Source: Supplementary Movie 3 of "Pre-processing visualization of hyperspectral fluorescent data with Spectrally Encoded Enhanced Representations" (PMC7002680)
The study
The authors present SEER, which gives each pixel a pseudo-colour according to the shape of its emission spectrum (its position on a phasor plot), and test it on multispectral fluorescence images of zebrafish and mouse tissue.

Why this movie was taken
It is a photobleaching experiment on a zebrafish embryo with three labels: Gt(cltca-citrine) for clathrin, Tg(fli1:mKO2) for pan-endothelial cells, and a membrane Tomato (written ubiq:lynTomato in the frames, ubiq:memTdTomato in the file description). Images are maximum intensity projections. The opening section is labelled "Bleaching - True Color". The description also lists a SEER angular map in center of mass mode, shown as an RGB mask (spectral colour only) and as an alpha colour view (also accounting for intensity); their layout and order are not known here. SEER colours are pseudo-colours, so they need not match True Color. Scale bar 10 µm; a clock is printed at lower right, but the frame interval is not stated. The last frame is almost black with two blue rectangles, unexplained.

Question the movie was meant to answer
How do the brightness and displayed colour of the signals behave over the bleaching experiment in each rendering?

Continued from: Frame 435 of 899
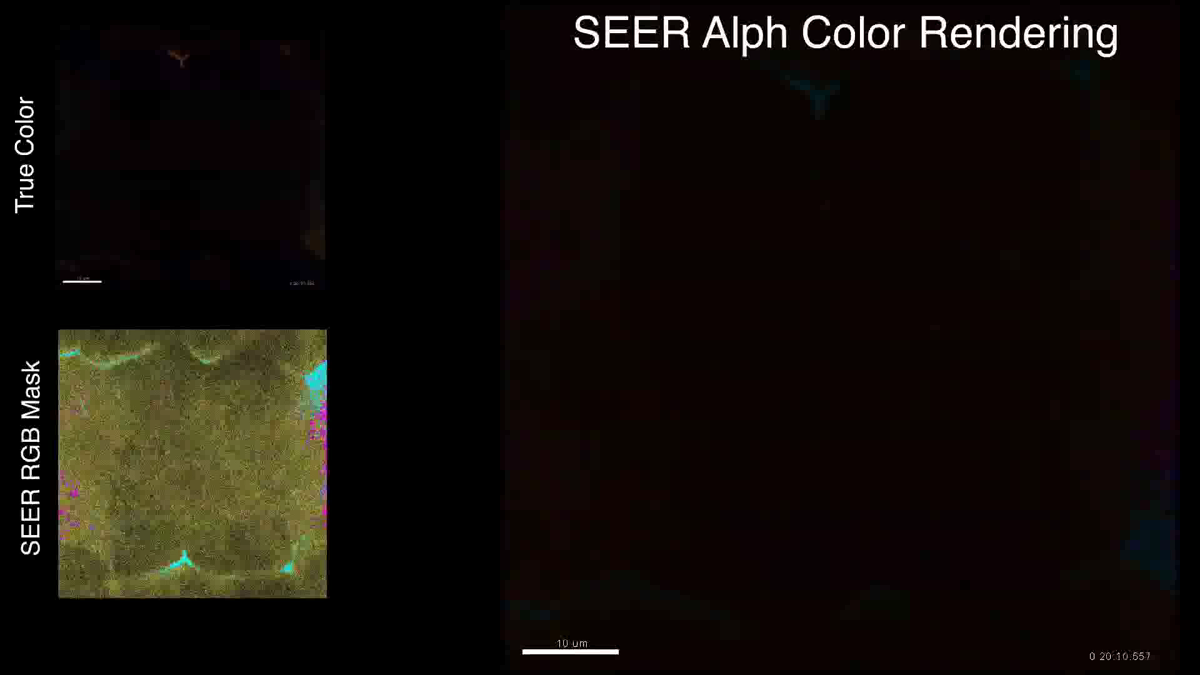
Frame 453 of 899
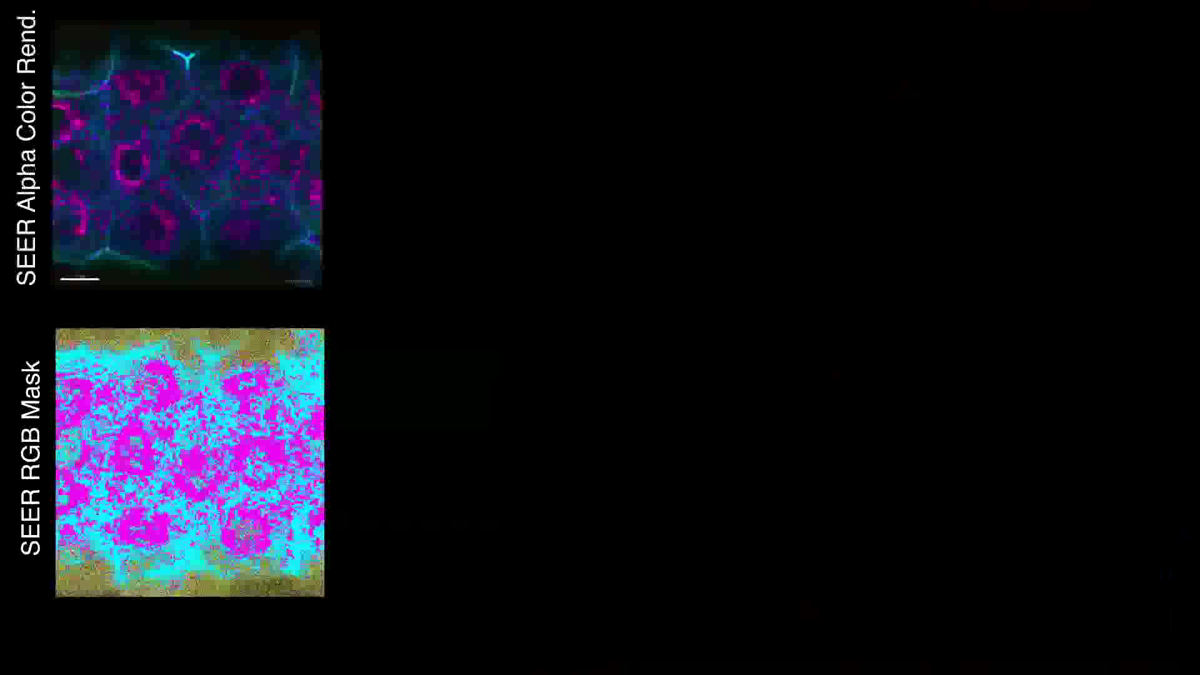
Bleaching has reached a slow tail: from about 20 to 22.6 min, little changes beyond noise. Lyn-Tomato persists at the three-way junction and right-hand patch, and clathrin-citrine at the right edge, while the left-hand clathrin flecks only flicker. The central cells show no refilling. Such slow loss fits either resupply from unscanned parts of the marginal cells or a low light dose there, so it does not decide between them.

The bright sheet is another replay from an early state, not renewed fluorescence. The two SEER views placed together are not from the same moment: the intensity-weighted one matches clock zero, whereas the mask matches a state about 1.2 min later. Citrine is concentrated in perinuclear rings and clumps at zero, yet the later mask's clathrin class spreads across much wider patches, including over several nuclei. Most of that spread probably reflects Lyn-Tomato already lost there, leaving weak citrine in cytoplasm projected above or below the nuclei to set the spectrum, not clathrin moving into them. The mask's patch area therefore shouldn't be read as the size of clathrin-rich compartments.

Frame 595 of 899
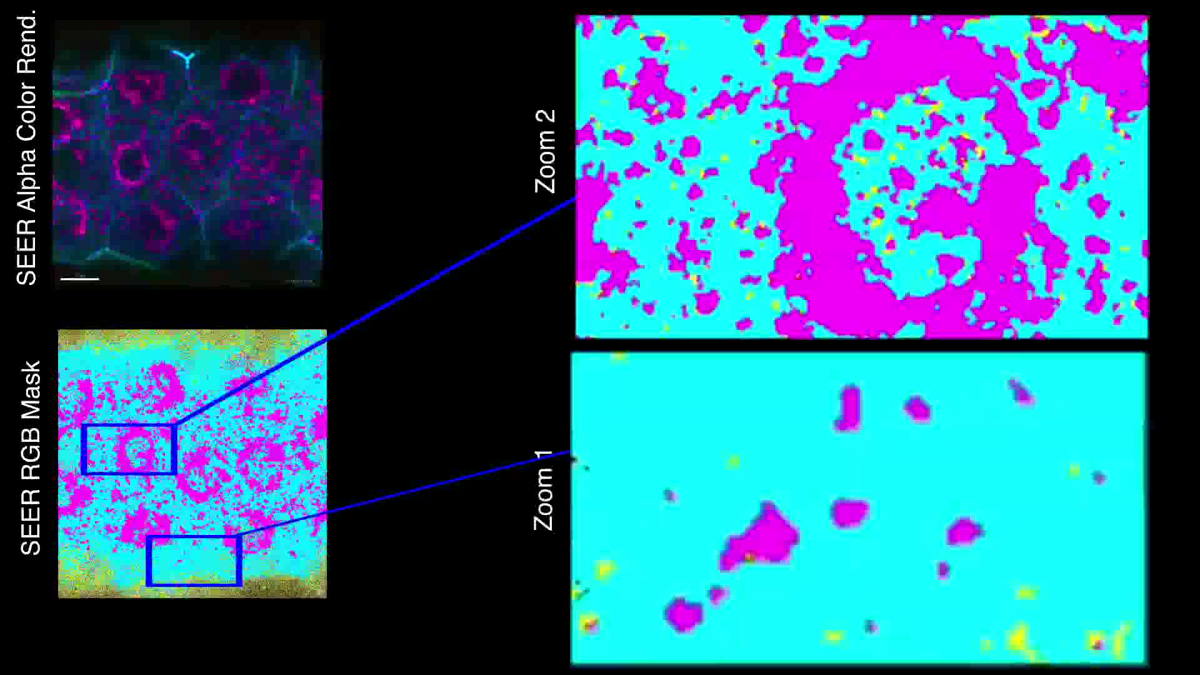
The tissue shows no new activity here: the sequence is held, with the intensity-weighted view at clock zero and the mask at about 1.2 min, then both restart from clock zero with two regions enlarged. Before most bleaching, Lyn-Tomato sets the spectrum over much of the cell surface, and clathrin-citrine prevails only where it is concentrated. Around one nucleus, clathrin forms an uneven collar roughly 2-3 µm thick, with smaller islands through the cytoplasm, consistent with Golgi and endosomal clusters. The second region holds the long-lived three-way junction, where Lyn-Tomato's class is almost continuous across contact and neighbouring surface, as expected of one membrane label. This view is magnified more than its box implies and spans only about 9 by 5 µm, so its few clathrin islands measure about 0.2-1.3 µm. The smallest could be single carriers or coated pits blurred by optics, the larger ones endosomes or clusters.

The nuclear interior is mostly Tomato class with small clathrin patches and flecks of the weak-signal class, probably membrane and cytoplasm above or below it. Compared with the held mask, this shows that the broad clathrin patches over nuclei arise largely as Tomato bleaches in the first minute.

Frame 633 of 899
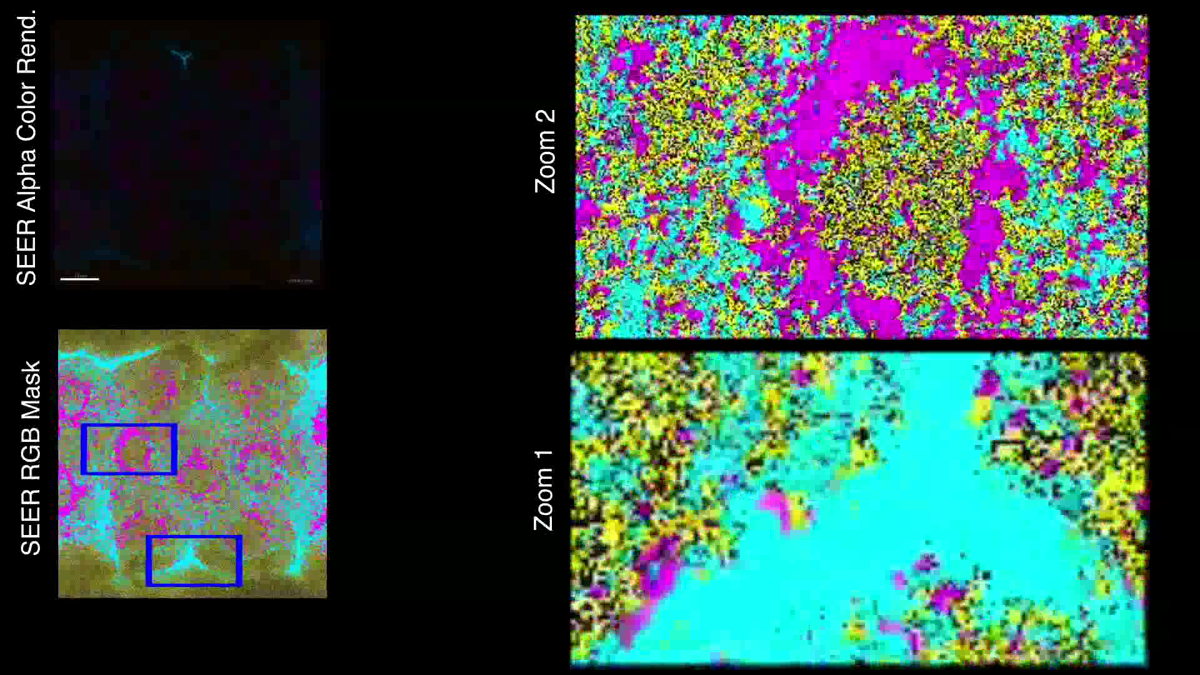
Bleaching strips the label from the enlarged cell in stages that follow how much of each protein was there. Lyn-Tomato fails first relative to citrine: the clathrin class quickly thickens the perinuclear collar and spreads over the nucleus, which is a change of spectral balance and not clathrin entering it. The weak signal above or below the nucleus then runs out, from its rim inward, and a clathrin-class patch near its centre persists longer, probably a small vesicle cluster in the projected cytoplasm. The nucleus becomes a rounded speckled area, and finally the collar opens into arcs, its upper-left portion most complete and its right side weakest.

At the three-way junction, flanking membrane dissolves into noise while Lyn-Tomato keeps its class along three converging contacts. The clathrin islands there do not keep their positions; vesicle movement is possible, but fluctuation near the class boundary is just as likely. At about 6 min the stem of surviving label is still roughly 3 µm wide, wider than a contact, so oblique, overlapping or out-of-focus membrane may contribute.

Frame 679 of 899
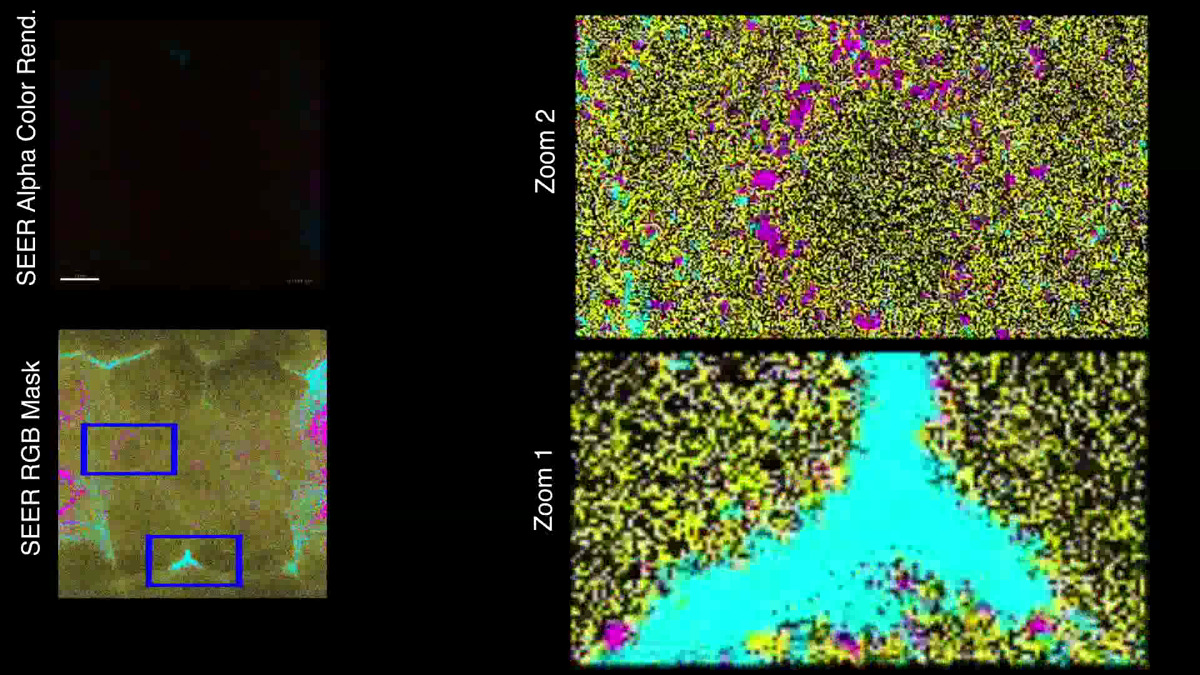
The enlarged cell now runs out of detectable fluorophore, while membrane at the three-way junction still holds enough Lyn-Tomato for a clear spectrum. Tomato-class patches over the cell surface go first and are largely gone by mid-interval. The clathrin-citrine collar thins into arcs, then flecks, with its right side failing about 3-4 min before its upper-left portion. Starting density alone does not explain this: a lower arc of the same collar began about as rich in citrine and failed some 3 min sooner, so local dose, depth or exchange may also matter. The upper-left arc looks weaker, then firmer, then broken again, which fits flicker near the detection limit better than new clathrin arriving.

At the junction, the remaining flanking membrane drops into speckle early; the arms then narrow as their dimmer edges fail, and the stem shrinks from about 3 to 1.1 µm. Its centre shows no clear net shift, so this is edge loss and not displacement.

The nucleus remains a darker patch, and outlines persist between exhausted cells. This refines my noise reading: the speckled class still carries weak, tissue-dependent residual fluorescence or background, too little to identify its label.

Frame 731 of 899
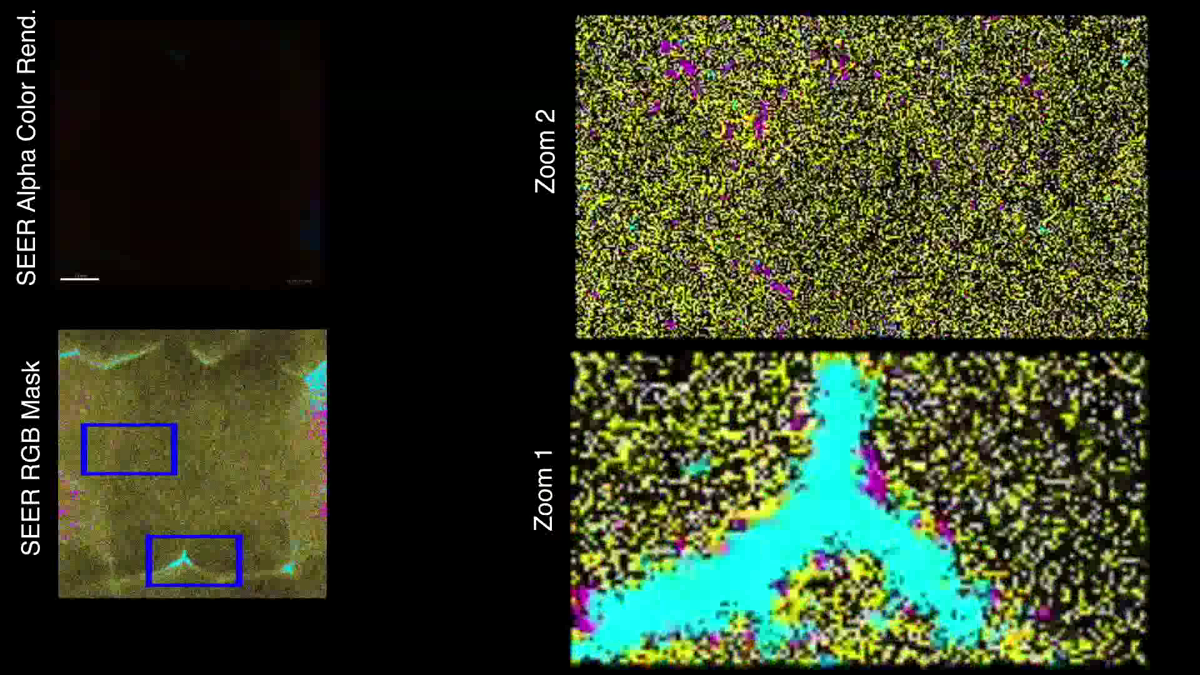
The enlarged cell's perinuclear clathrin pool now drops to the detection limit. The last collar arcs break up in the first third of the interval, and mostly shifting flecks follow. The nucleus is still a darker patch, but its contrast with the cytoplasm falls from about 14% to only a few percent. This supports the view that the speckle carried faint cytoplasmic fluorescence, which has now faded toward the same background as the nucleus. Elsewhere, marginal Lyn-Tomato on the left is nearly lost and right-edge clathrin turns patchy.

Lyn-Tomato at the three-way junction keeps its class while its arms thin and its flanks fall into noise; the stem narrows from about 1.1 to 0.7 µm, close to what a blurred contact would give. The stem also slides sideways by about 1 µm, probably slow drift. Clathrin-class patches appear briefly beside it; endosomes are possible, but so is flicker at the dim edge.

In the first third, at about 14.5 min, Lyn-Tomato abruptly regains area at several outlying contacts, including a corner junction, while the central cells do not. The simultaneous step points to a small depth change rather than resupply, and the gain then fades.

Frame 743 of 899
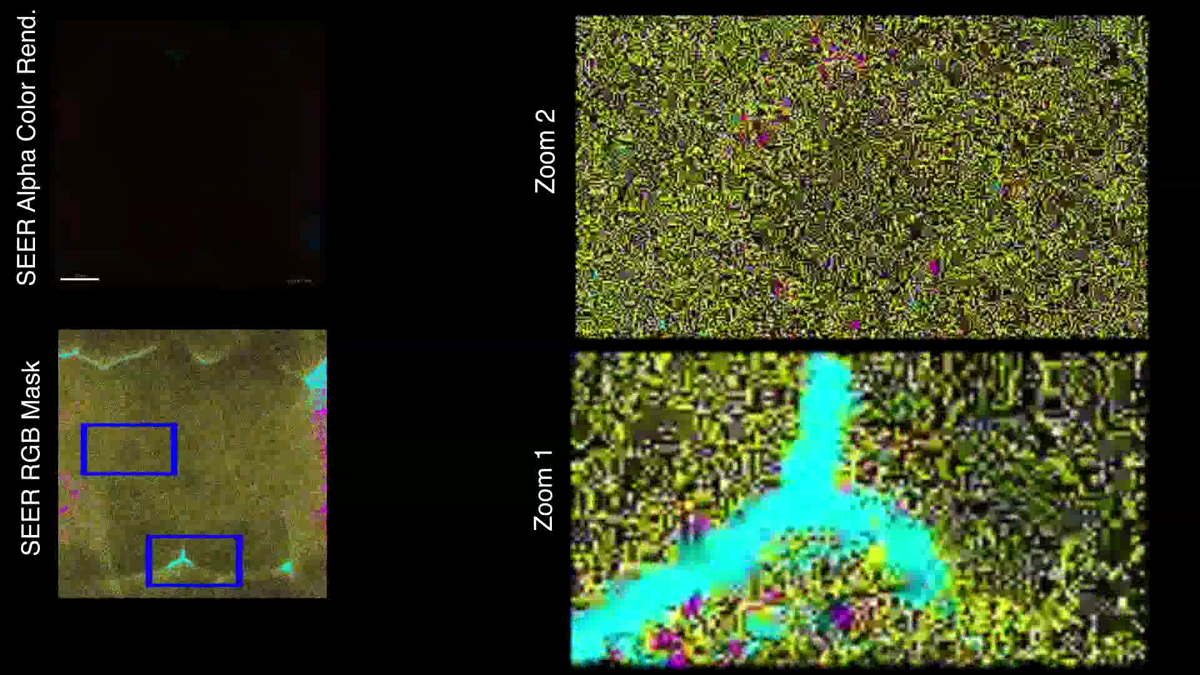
The exhausted sheet is still in its slow bleaching tail, and the three-way junction is the main structure keeping a clear Lyn-Tomato spectrum. Its right-hand arm frays, then ends up shorter by roughly 0.5-0.7 µm from about halfway through, while the left arm and stem keep their class. The weaker end has probably run out of Tomato, since contact remodelling should also move the neighbouring arms. The stem shifts only a few tenths of a micrometre further, which fits drift. Clathrin-class spots beside the junction change place each time, so they cannot be followed as endosomes.

In the enlarged cell, citrine flecks flicker but recur beside and above the nucleus, where the collar lasted longest. A trace of that perinuclear pool therefore probably sits at the detection limit, rather than being entirely gone. The nucleus also reappears intermittently as a darker patch, so its surroundings still carry slightly more residual signal than the nucleus itself.

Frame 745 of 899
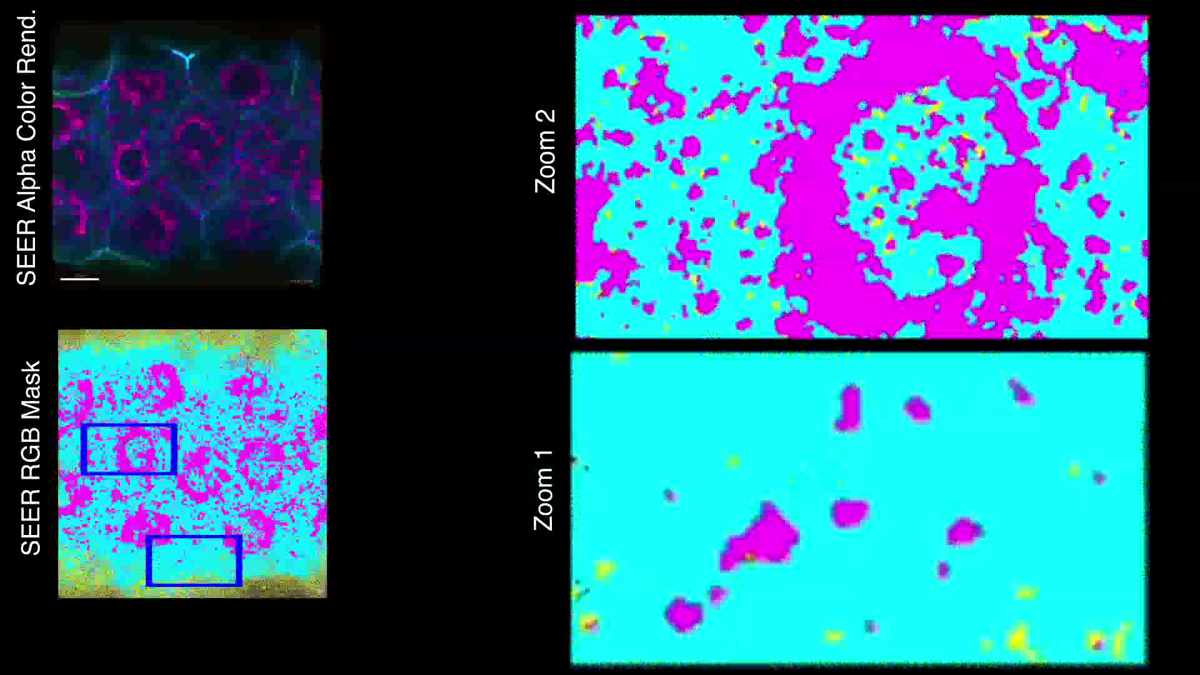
The sheet has not recovered: the sequence jumps in a single step from the exhausted tail back to an early, largely unbleached state, with no gradual refilling.

Set side by side, the two states show what bleaching did. Lyn-Tomato initially dominates the spectrum of contact and flanking membrane alike, so the mask hides the three-way junction, though the intensity-weighted view shows it brightest. The Y of the late frames was therefore a concentration or survival pattern, exposed as weaker flanks failed, and not a structure that formed. In the enlarged cell, the last citrine flecks beside and above the nucleus fall on or just outside the original perinuclear collar, which fits remnants of that Golgi or endosomal pool, allowing for drift.

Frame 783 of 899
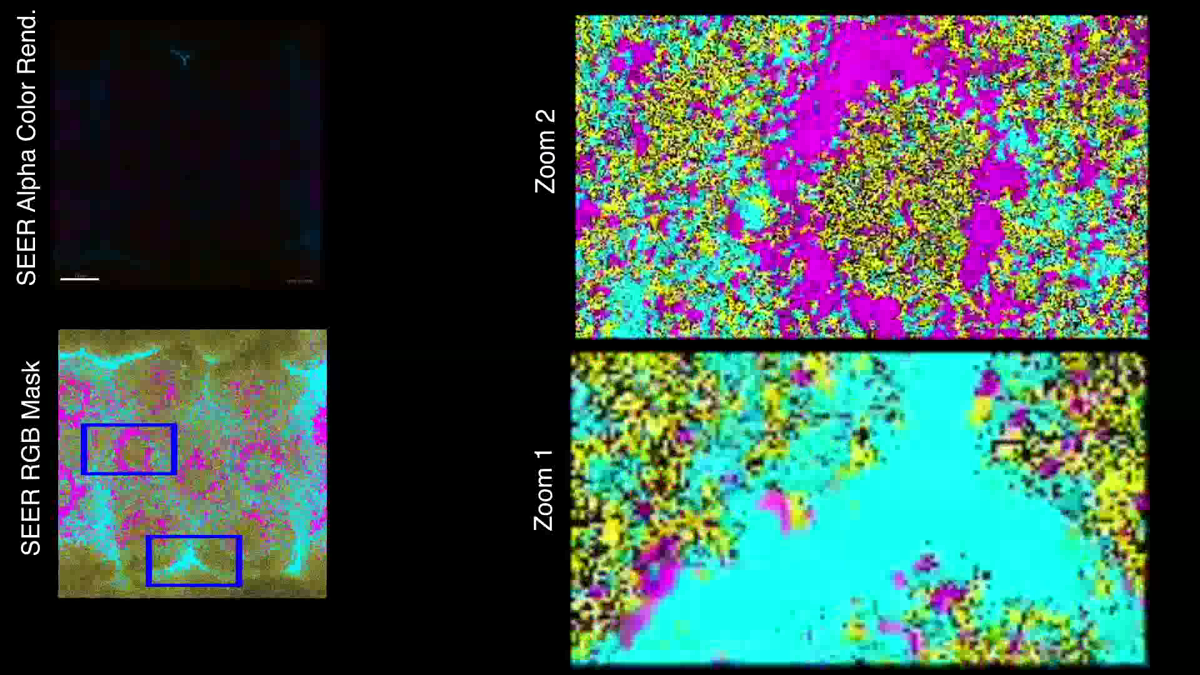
Bleaching is shown again from the early state, and what each region becomes depends on which proteins it held. Around the enlarged nucleus, Lyn-Tomato loses its dominance first. The clathrin-citrine class thickens the collar and crosses much of the nucleus early on, before the nucleus turns to speckle. The collar stays nearly continuous until late, then thins and breaks, its right side weakest and its upper-left arc firmest. This is the same recording replayed, so agreement with the earlier run adds no independent evidence.

Membrane flanking the three-way junction mostly skips the clathrin stage, passing from Tomato class straight to speckle and leaving the Y. Clathrin patches appear briefly in one flank, but no broad domain forms, so there is probably little citrine there to take over as Tomato fades. This supports unequal local protein ratios as the cause of the swelling, although a shifting centre-of-mass colour map could contribute.

The collar's label stays identifiable well after its intensity looks almost black, so darkness there does not mean that the clathrin has gone.

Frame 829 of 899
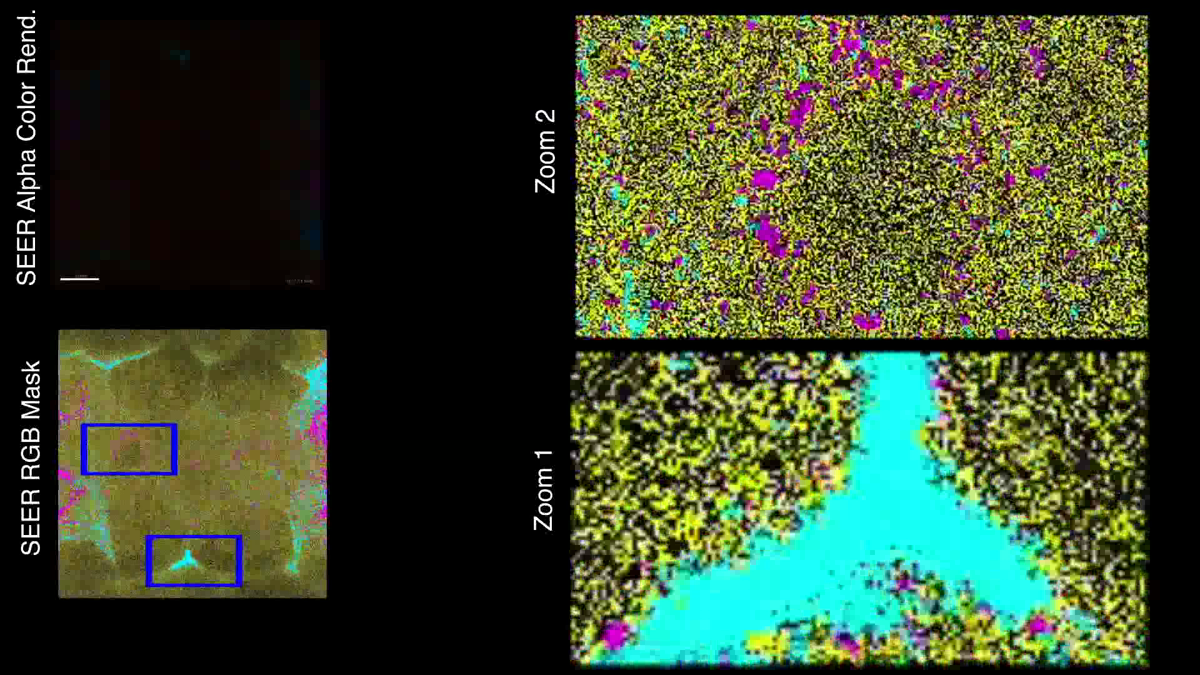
Bleaching now takes the enlarged cell's citrine below reliable detection, while Lyn-Tomato at the three-way junction remains identifiable. The clathrin collar thins and breaks during the first half, its right side failing first, and mostly flecks outline the nucleus at the end. Its upper-left arc weakens, firms and breaks again, which fits flicker at the detection limit rather than new clathrin recruitment.

The two flanks of the junction do not fade together. Tomato-class patches linger on the left until roughly mid-interval, whereas the right is already mostly speckle, so the left-hand membrane probably retained more Tomato or lay at a more favourable depth. Speckle opens between the lower arms as their weaker inner edges fail. The stem narrows strongly, from about 3 to 1.1 µm, and most of that loss comes before mid-interval. Its centre shows little net shift, with no visible contact remodelling.

